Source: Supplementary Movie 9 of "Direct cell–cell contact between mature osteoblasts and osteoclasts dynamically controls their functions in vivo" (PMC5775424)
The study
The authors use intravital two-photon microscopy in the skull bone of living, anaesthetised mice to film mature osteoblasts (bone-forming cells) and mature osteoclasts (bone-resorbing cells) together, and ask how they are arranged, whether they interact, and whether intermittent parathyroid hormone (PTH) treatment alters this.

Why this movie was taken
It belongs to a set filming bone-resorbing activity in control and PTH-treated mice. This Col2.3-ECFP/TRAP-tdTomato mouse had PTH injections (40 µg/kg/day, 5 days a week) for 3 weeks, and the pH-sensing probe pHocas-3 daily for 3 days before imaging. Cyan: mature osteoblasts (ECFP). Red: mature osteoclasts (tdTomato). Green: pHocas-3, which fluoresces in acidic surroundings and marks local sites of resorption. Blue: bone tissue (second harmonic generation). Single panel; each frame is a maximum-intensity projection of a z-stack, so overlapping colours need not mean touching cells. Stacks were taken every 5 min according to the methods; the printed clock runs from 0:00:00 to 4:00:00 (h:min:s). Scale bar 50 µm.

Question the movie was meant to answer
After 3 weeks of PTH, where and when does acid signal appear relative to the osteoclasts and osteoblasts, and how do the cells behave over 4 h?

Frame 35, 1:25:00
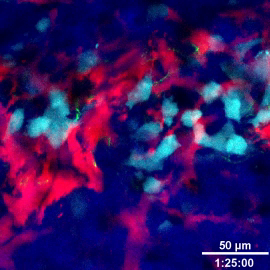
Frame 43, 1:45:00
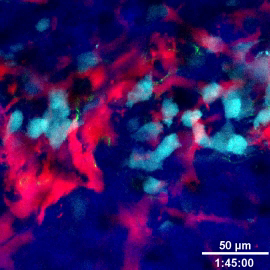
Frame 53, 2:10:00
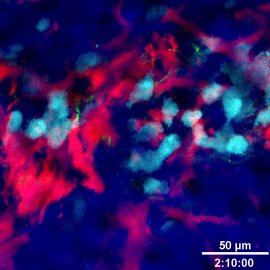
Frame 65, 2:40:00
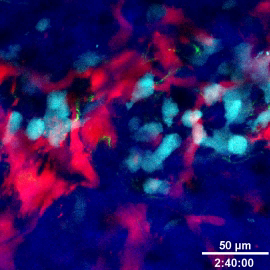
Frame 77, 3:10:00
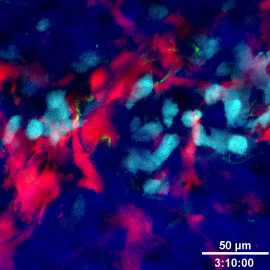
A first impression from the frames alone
One older thread becomes the starting point of the longest-growing acid site. The frames show a short, faint pHocas-3 thread just off this cell from the start. The cell's foot spreads over it by about 1:25. An arm then grows from it and becomes a bright hooked arch that persists to 4:00, while the cell stays in place. The other threads stay unchanged when osteoclasts cover or leave them. By inference, this thread may mark a prepared, partly resorbed or probe-rich edge that an osteoclast reuses, so not every thread need be an inert fibre. The hooked outline could follow a pit wall, pore or bone ridge. A slow focus shift, or probe-rich mineral already lying beneath the cell, could also contribute.

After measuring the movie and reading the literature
Acid arch joins an older green thread
In one movie, one bone-resorbing cell spread over a faint green thread that was already there, and a new acid signal then appeared along the cell's bone-facing edge, joined the thread and grew for nearly three hours; whether the thread guided it was not tested.

Osteoclasts acidify the mineral beneath them, and pHocas-3, fixed to mineral, lights up there. The tests that would show what the thread does (single planes, linear data, an acid-insensitive dye, a pump inhibitor) cannot be run on this published projection, so cause is untested.

What is seen is one event. A thread about 1.5 by 5 µm lies just off a broad osteoclast at 0:00. The foot spreads over it between about 0:50 and 1:30. An arm at the bone-facing edge starts at about 1:05 and reaches about 90 grey levels by 4:00; the thread rises from 34.5 to 92. Bleed-through, saturation and lateral drift do not explain this.

'Grows from it' is not shown. Of 53 arm pixels, 43 start within the same half hour; three rows start earlier near the thread and three show no order. 'Other threads unchanged' is only partly true: four of six changed by 20% or less, two gained 28% and 54%, none near 2.7-fold. The thread also crept up before contact.

The arch follows a concave bone edge. About 20 µm along it, beneath another osteoclast and with no visible earlier thread, a second spot came at about 0:50 and went by about 2:05. So a site can form on this rim without a visible thread.

The authors applied gamma 2.5 to pHocas-3 without stating its direction. One reading makes the added signal equal on thread and flanks, like a glow over an unchanged fibre; the others make it thread-shaped.

In four other probe movies, 5 of 93 new in-cell sites lay beside early off-cell green, and the one comparable covered thread made no arch. Against my reading, Movie 9 itself gives 5 of 15 with 12% of the area, and all five movies 10 of 108 with about 6 expected. The detector is crude, but this leaves association open.

My best account, about 65%, is ordinary secretion by an osteoclast that reached a bone edge where the thread also lies. Reuse of a prepared edge is 12-15%; slow focal change about 12%, since only XY drift was corrected.

The paper does not discuss this. Fig. 6c leaves the thread outside the osteoclast mask, as noise, and Fig. 6e gives a nearly flat field average. The nearest behaviour is in vitro, where osteoclasts extend their own pits along one side (PMC5482982). What is left as new is one in vivo time record, and a caution that an off-cell thread counted as background can later lie inside an osteoclast area.

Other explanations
1. Thread is a prepared, partly resorbed or probe-rich edge that the osteoclast reuses (about 15%). For: coincidence, 2.7-fold rise, earlier onset near the thread in rows 139-141, two of three gamma readings, 5 of 15 in Movie 9, probe binds mineral. Against: 1 event only; a thread-free site on the same rim; 1 of 1 comparable thread in Movie 8 without an arch; no order in rows 136-138. 
2. Slow focal change, or an arch already present in a neighbouring plane (about 12%). For: projections of 3 µm steps, only XY drift corrected; overall red fell 62 to 43 and blue rose 79 to 93; thread crept up before contact; fibres (196,48) and (89,98) also brightened 28% and 54%. Against: local blue flat while the arm rises to about 90. Cannot be closed without the stack. 
3. Crosstalk or unmixing error for the arch (about 5%). Against: bright red body gives green 2-4. The threads themselves may be residual autofluorescence; not tested.

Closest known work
PMC5775424 (source, opened): same movie and probe; marginal arcs and BRI time courses; no threads or reuse. 
PMC6443987 (opened in passages): nearest for the off-cell signal; says some green signal lies along bone surfaces near osteoclasts and that the probe is fixed to bone; no osteoclast arriving on such a signal in the passages read. 
PMC5482982 (opened in passages): nearest for behaviour; live human osteoclasts in vitro start a pit and extend it along one side with a crescent sealing zone; it is the cell's own pit, with no pre-existing thread. 
PMC8042231 (opened in passages): sealing zone lines the cavity wall; surface collagen hinders sealing zone formation, which weighs against a collagen fibre as a preferred start. 
PMC6237210 (opened in passages): off-cell pHocas-3 signal treated as noise. 
PMC3827903: abstract only. 
Left as new: one in vivo time record of an osteoclast covering an off-cell pHocas-3 thread followed by a lasting arch. Two searches for reuse of old resorption edges found no live in vivo record.

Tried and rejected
Bleed-through, saturation and lateral drift: rejected. Outgrowth from the thread: not shown, not excluded (mixed by row). Hinge fit of the thread failed (0:15 or 2:05), so its onset is not claimed. Count of new persistent in-cell sites beside early off-cell green: Movies 9, 8, 10, 7, 2 = 5/15, 0/39, 2/13, 2/20, 1/21, with 12%, 1.6%, 12.6%, 2.3%, 6.5% of field area near such green; total 10/108 against about 6 expected from area. Beside any early green, in or out of cells: 9/15, 24/39, 8/13, 7/20, 6/21 (54/108). So both Movie 9 and the pooled count lean towards association, against my reading; the detector includes osteoblast residue and moving-cell edges, and area is a crude null. It does find the arch (104,137) and the thread-free rim site (94,163).

